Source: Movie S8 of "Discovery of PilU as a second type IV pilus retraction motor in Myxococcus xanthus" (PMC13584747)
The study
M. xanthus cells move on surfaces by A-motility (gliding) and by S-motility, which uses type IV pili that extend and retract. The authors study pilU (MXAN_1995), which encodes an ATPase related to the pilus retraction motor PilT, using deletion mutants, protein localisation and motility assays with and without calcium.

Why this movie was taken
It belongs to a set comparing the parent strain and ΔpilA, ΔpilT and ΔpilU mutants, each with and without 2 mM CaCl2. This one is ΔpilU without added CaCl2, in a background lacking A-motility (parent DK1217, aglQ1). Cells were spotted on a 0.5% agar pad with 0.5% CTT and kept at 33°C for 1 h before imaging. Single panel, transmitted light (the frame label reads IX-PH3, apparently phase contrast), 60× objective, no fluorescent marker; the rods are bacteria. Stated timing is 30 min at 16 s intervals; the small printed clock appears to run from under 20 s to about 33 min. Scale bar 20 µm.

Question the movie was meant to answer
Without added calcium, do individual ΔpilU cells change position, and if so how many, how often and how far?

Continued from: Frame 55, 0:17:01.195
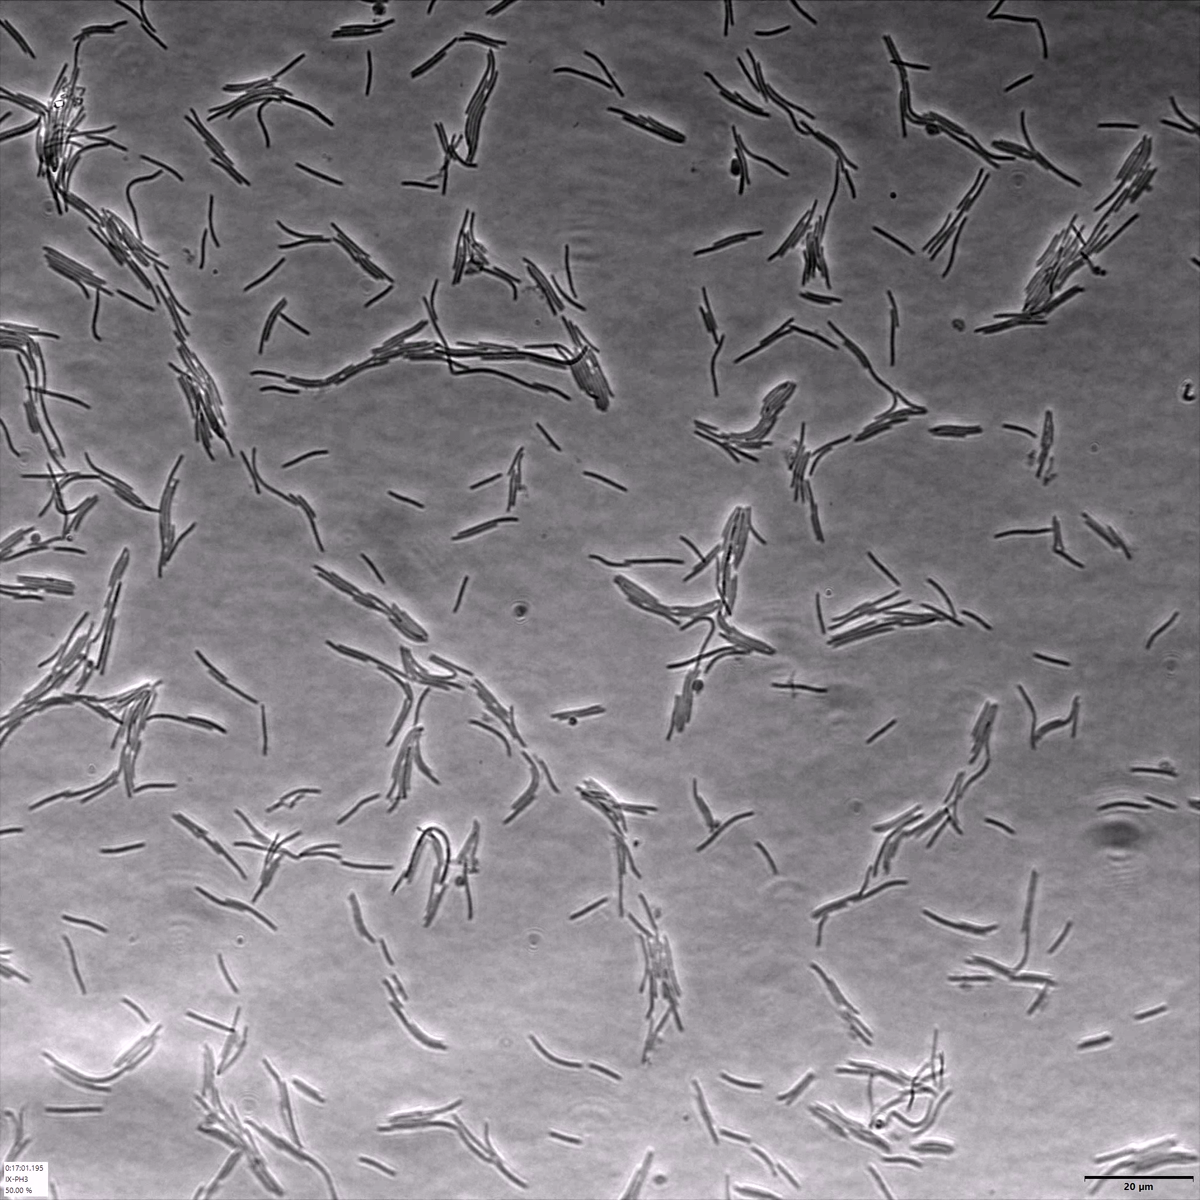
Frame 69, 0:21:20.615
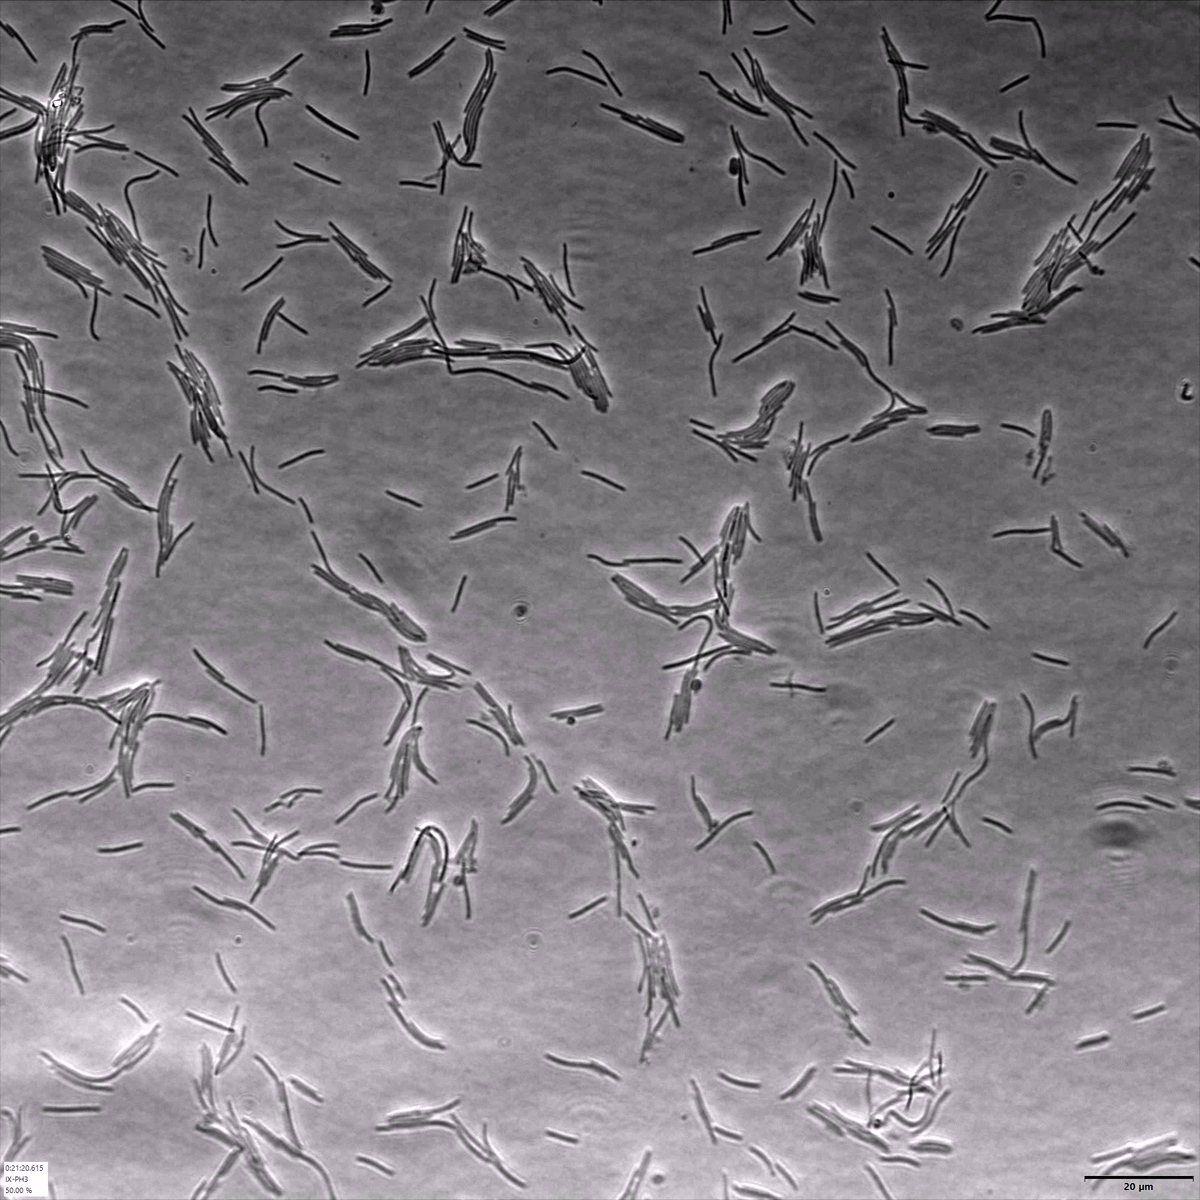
ΔpilU cells keep creeping lengthwise, and one breaks away from its group onto open agar. This rod, at the edge of a loose cluster near the large dense clump, slides about 5–6 µm outward at a little over 1 µm per minute and leaves a gap behind, with no neighbour close ahead. A push could have started the move but not continued it after contact broke, so its pili probably pulled on unseen matrix; agar alone did not trigger pilus retraction in matrix-deficient M. xanthus (PMC3016331).

The rod advancing earlier beyond the long streak now reaches the next bundle, closing the last 3 µm and parting from the cell behind. A free rod also slides about 4–5 µm along its axis until it overlaps its neighbour, adding a clean single-cell case.

Other links break: the long horizontal chain loses its tail as bridging cells withdraw into the large bundle, and the streak joined earlier reopens. Most isolated rods remain still, so retraction without PilU appears to work, probably through PilT, but it moves few cells and moves them slowly.

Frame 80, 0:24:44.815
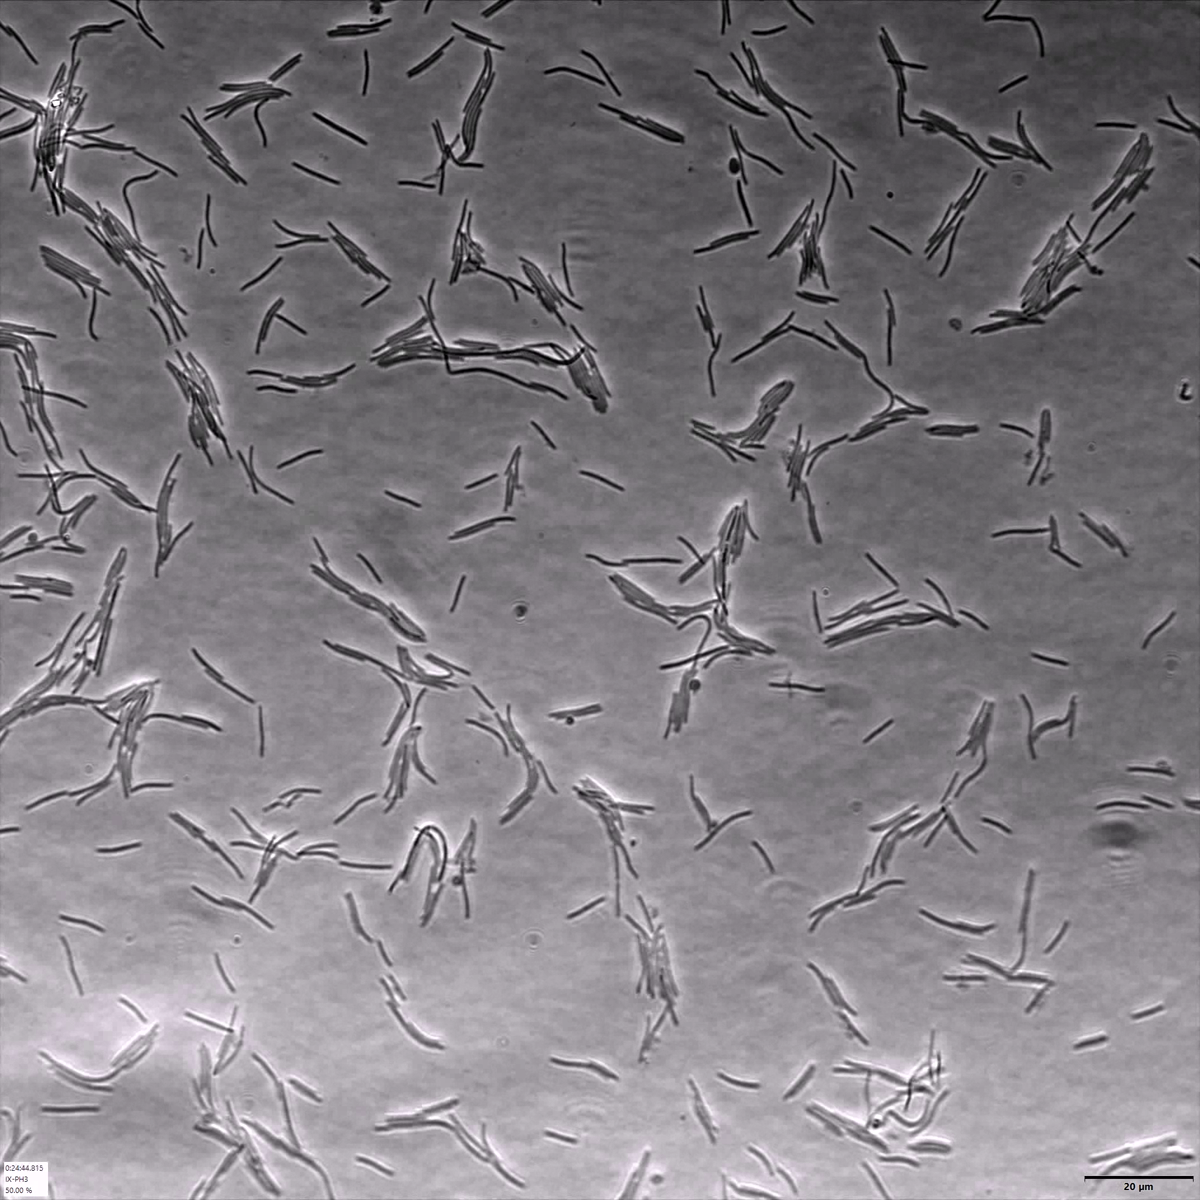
ΔpilU cells keep exchanging partners, and several rods now pass completely from one group to another. From the large horizontal bundle a rod slides out toward the short group that had lost contact with it, bridges the gap, then parts from the bundle and continues into the short group, covering roughly a cell length in about three minutes. Beyond the streak, the last cell of the thin chain follows its leader about 5 µm toward the next bundle, leaving about 7 µm of bare agar behind; it is the third rod to take this line. The rod that left its bundle beside the streak turns as it meets the streak's edge and moves another 5 µm along it. Near a dense particle, a rod leaves the upright group and slides about 4 µm until its pole meets a neighbouring group.

These moves toward neighbours fit pili pulling on other cells or their matrix, probably retracted by PilT, and the repeated path suggests that matrix left by earlier cells may guide later ones. Other contacts are lost: a protruding rod draws back about 5 µm toward its group, and the large slanted bundle opens in its middle. Such withdrawals could reflect a reversed cell or adhesive tension. Most isolated rods still hold position.

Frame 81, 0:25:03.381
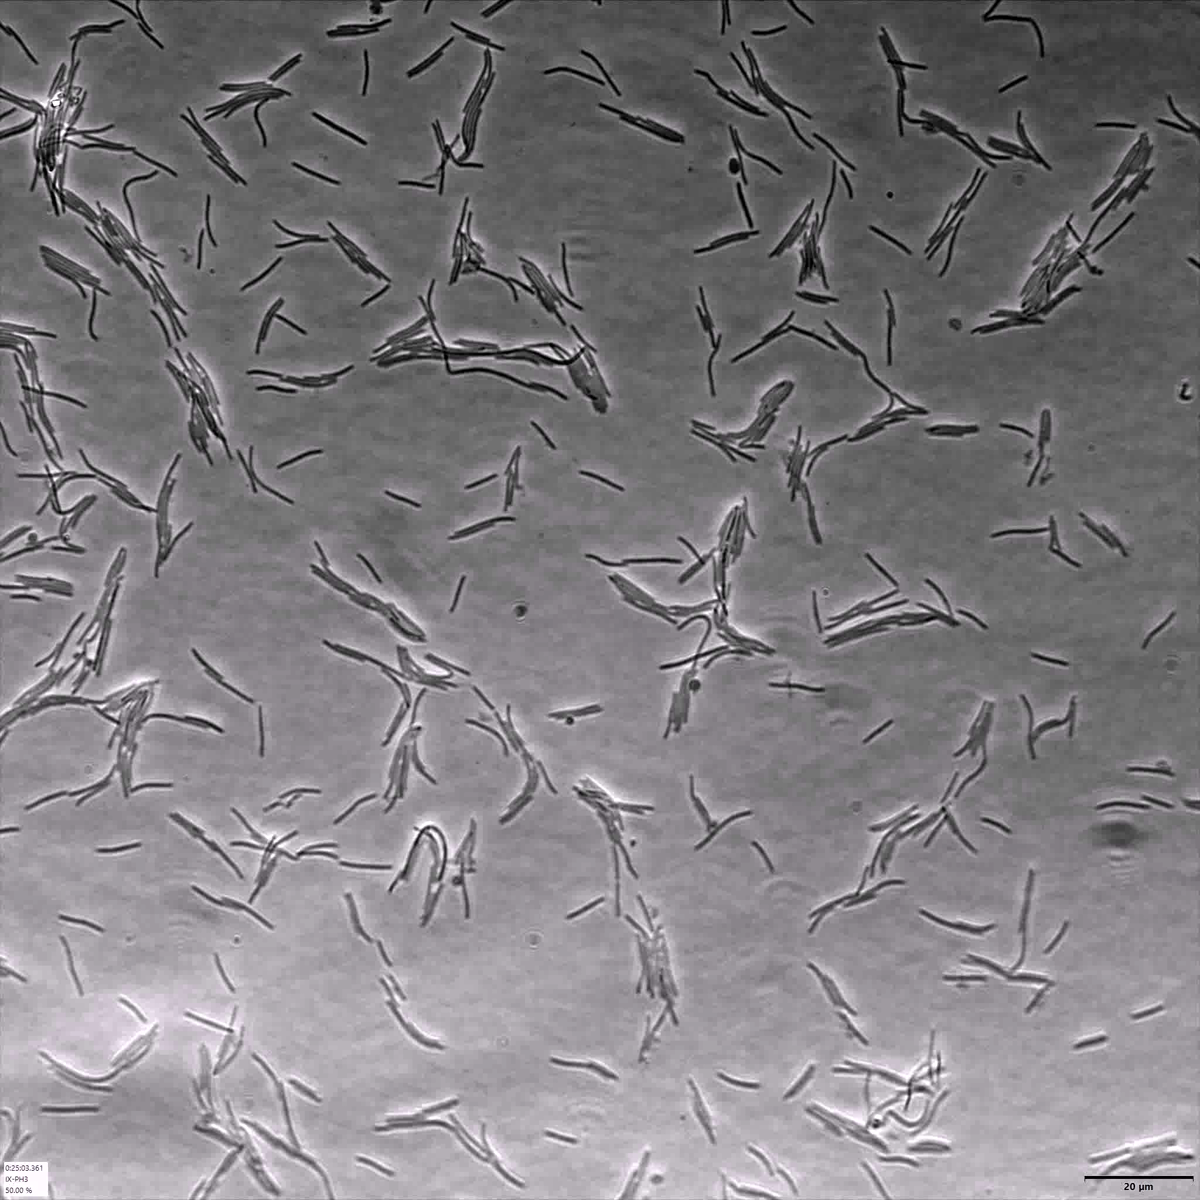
ΔpilU cells make and break no clear contacts over these 19 seconds, but the rods already under way keep moving. The follower from the thin chain, the rod entering the streak, the rod that crossed to the short horizontal group and a rod sliding out of a small upright group each shift by about 0.4–0.7 µm in the direction they were travelling. Bundles, chains and most isolated rods look unchanged.

The scene therefore looks still because movement at 1–2 µm per minute shows little in so short a time, and not because the cells have paused. That speed is some tens of times slower than a pilus retracting in gonococci (1–2 µm per second, PMC3691265), so a freely retracting pilus could have carried a cell several micrometres. Drag, adhesion to neighbours, pili pulling in opposite directions or weak retraction could each hold the cells back. In Vibrio cholerae, loss of PilU roughly halves retraction speed and force (PMC6821130), which might apply here, although the frames report no force.

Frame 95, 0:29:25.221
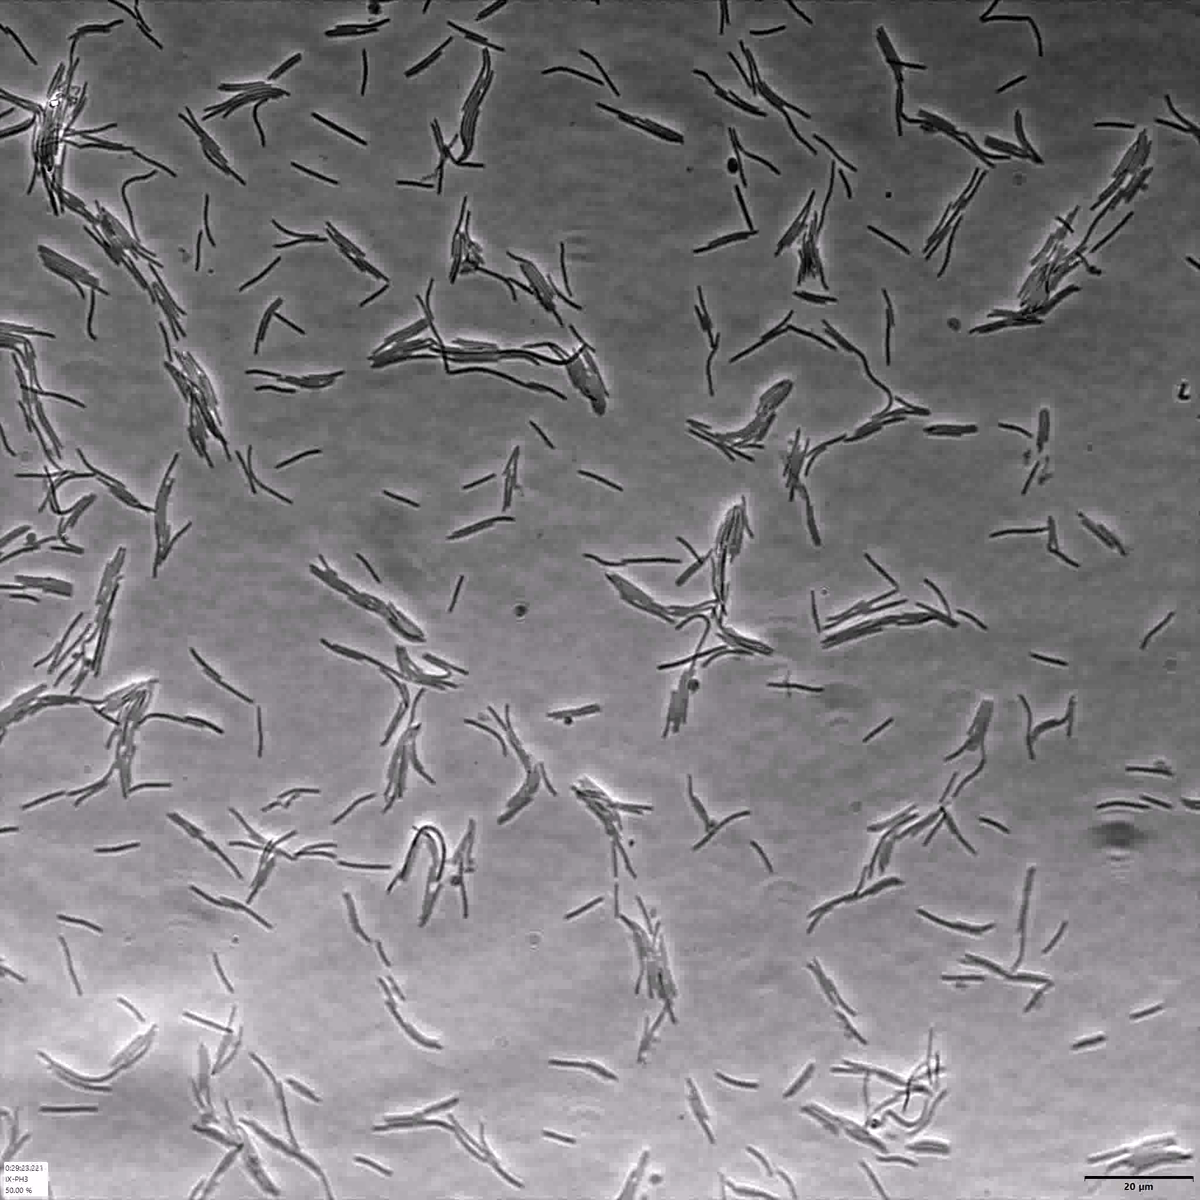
ΔpilU cells continue their slow lengthwise moves over these four minutes, completing several transfers between groups. Where a thin chain joined two groups end to end, one rod slides about 5 µm away from the upper group and in among the cells of the lower one, opening a gap behind it. The rod travelling along the streak's edge reaches the lower bundle and so spans the break in the streak. The follower from the thin chain slides another 3 µm into the bundle it has just reached, and the rod that crossed to the short horizontal group draws in by a further 2 µm. Each is the end of a journey already under way and not a withdrawal into a home group. They fit pili gripping the new neighbours or their matrix and retracting, probably through PilT, though adhesion between cells brought side by side could also draw them together.

A rod also slides slowly outward from a small upright group, by 1–2 µm. Most isolated rods and large groups, including the hairpin, keep their places. Movement without PilU therefore persists late in the recording, and it still rearranges contacts locally more than it spreads cells.

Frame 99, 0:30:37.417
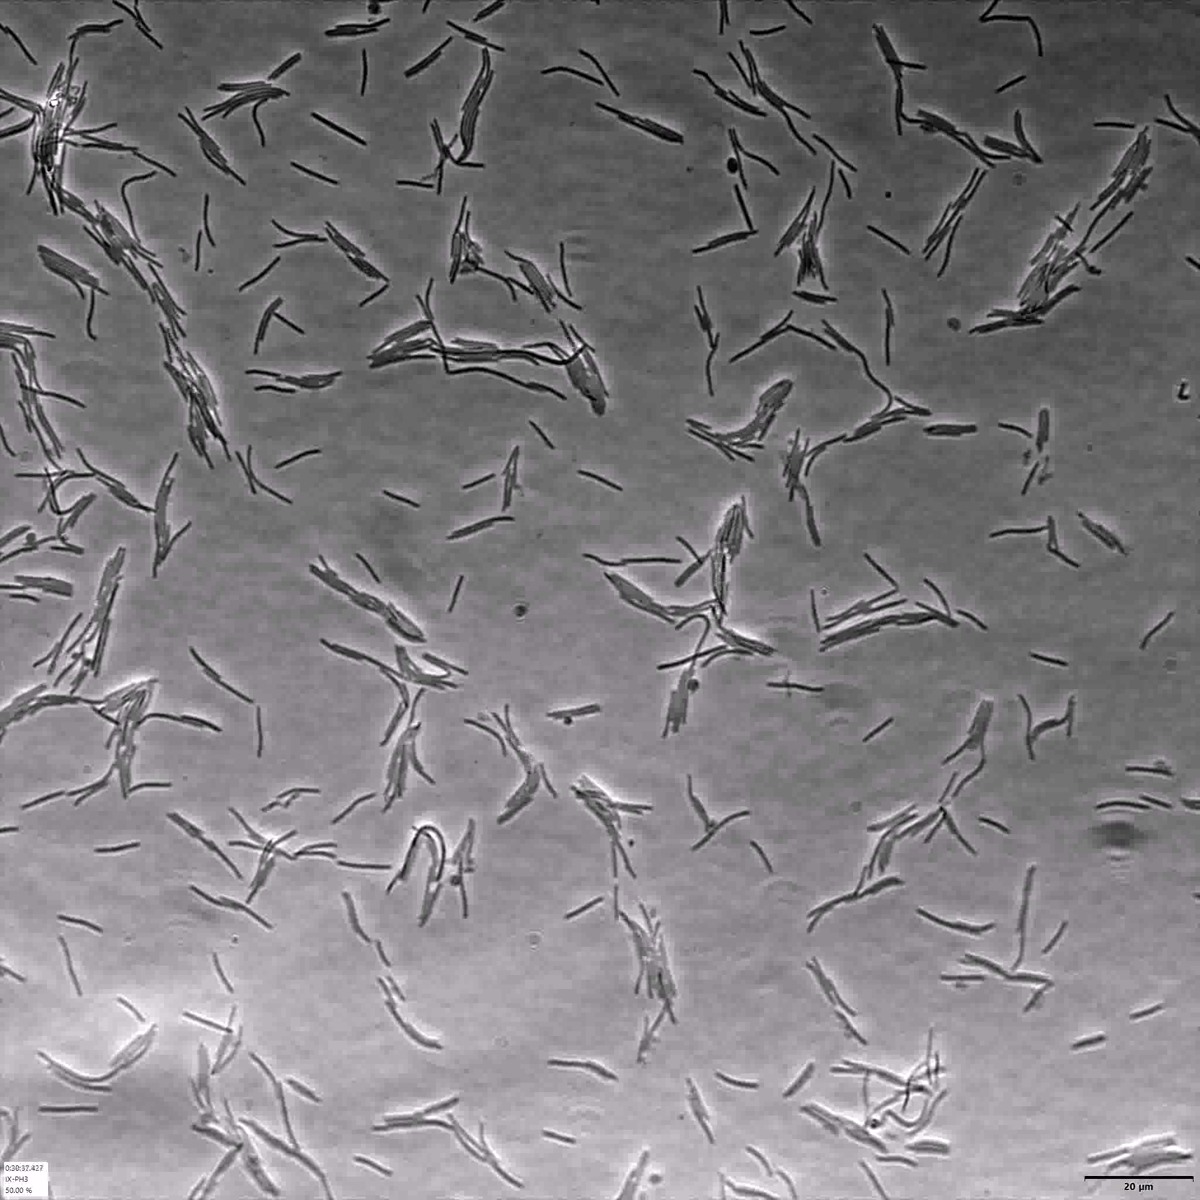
ΔpilU cells are mostly still over these 72 s, yet two rods set out from one bundle to another. Above the end of the large horizontal bundle, a rod that had been protruding from a short bundle closes the last of the gap, parts from the cells it came from and lies against the end of the horizontal bundle, a move of about 4 µm. At the break in the long streak, a rod slides about 4 µm out of the lower bundle toward the upper one and comes to lie beside the rod that already spans the gap. In the large curved group, the protruding rod slides about 1.5 µm further in among its neighbours.

Leaving one bundle and joining the next opens a gap behind the first rod, which is hard to explain by local settling. A pilus attached ahead and retracted, probably by PilT, fits both departures better, although a push by the cells behind could have started them. Isolated rods, the hairpin and the large bundles keep their positions, and the contact made in the previous interval persists. Transfers between neighbouring bundles are therefore still occurring half an hour into the recording, while few cells take part.

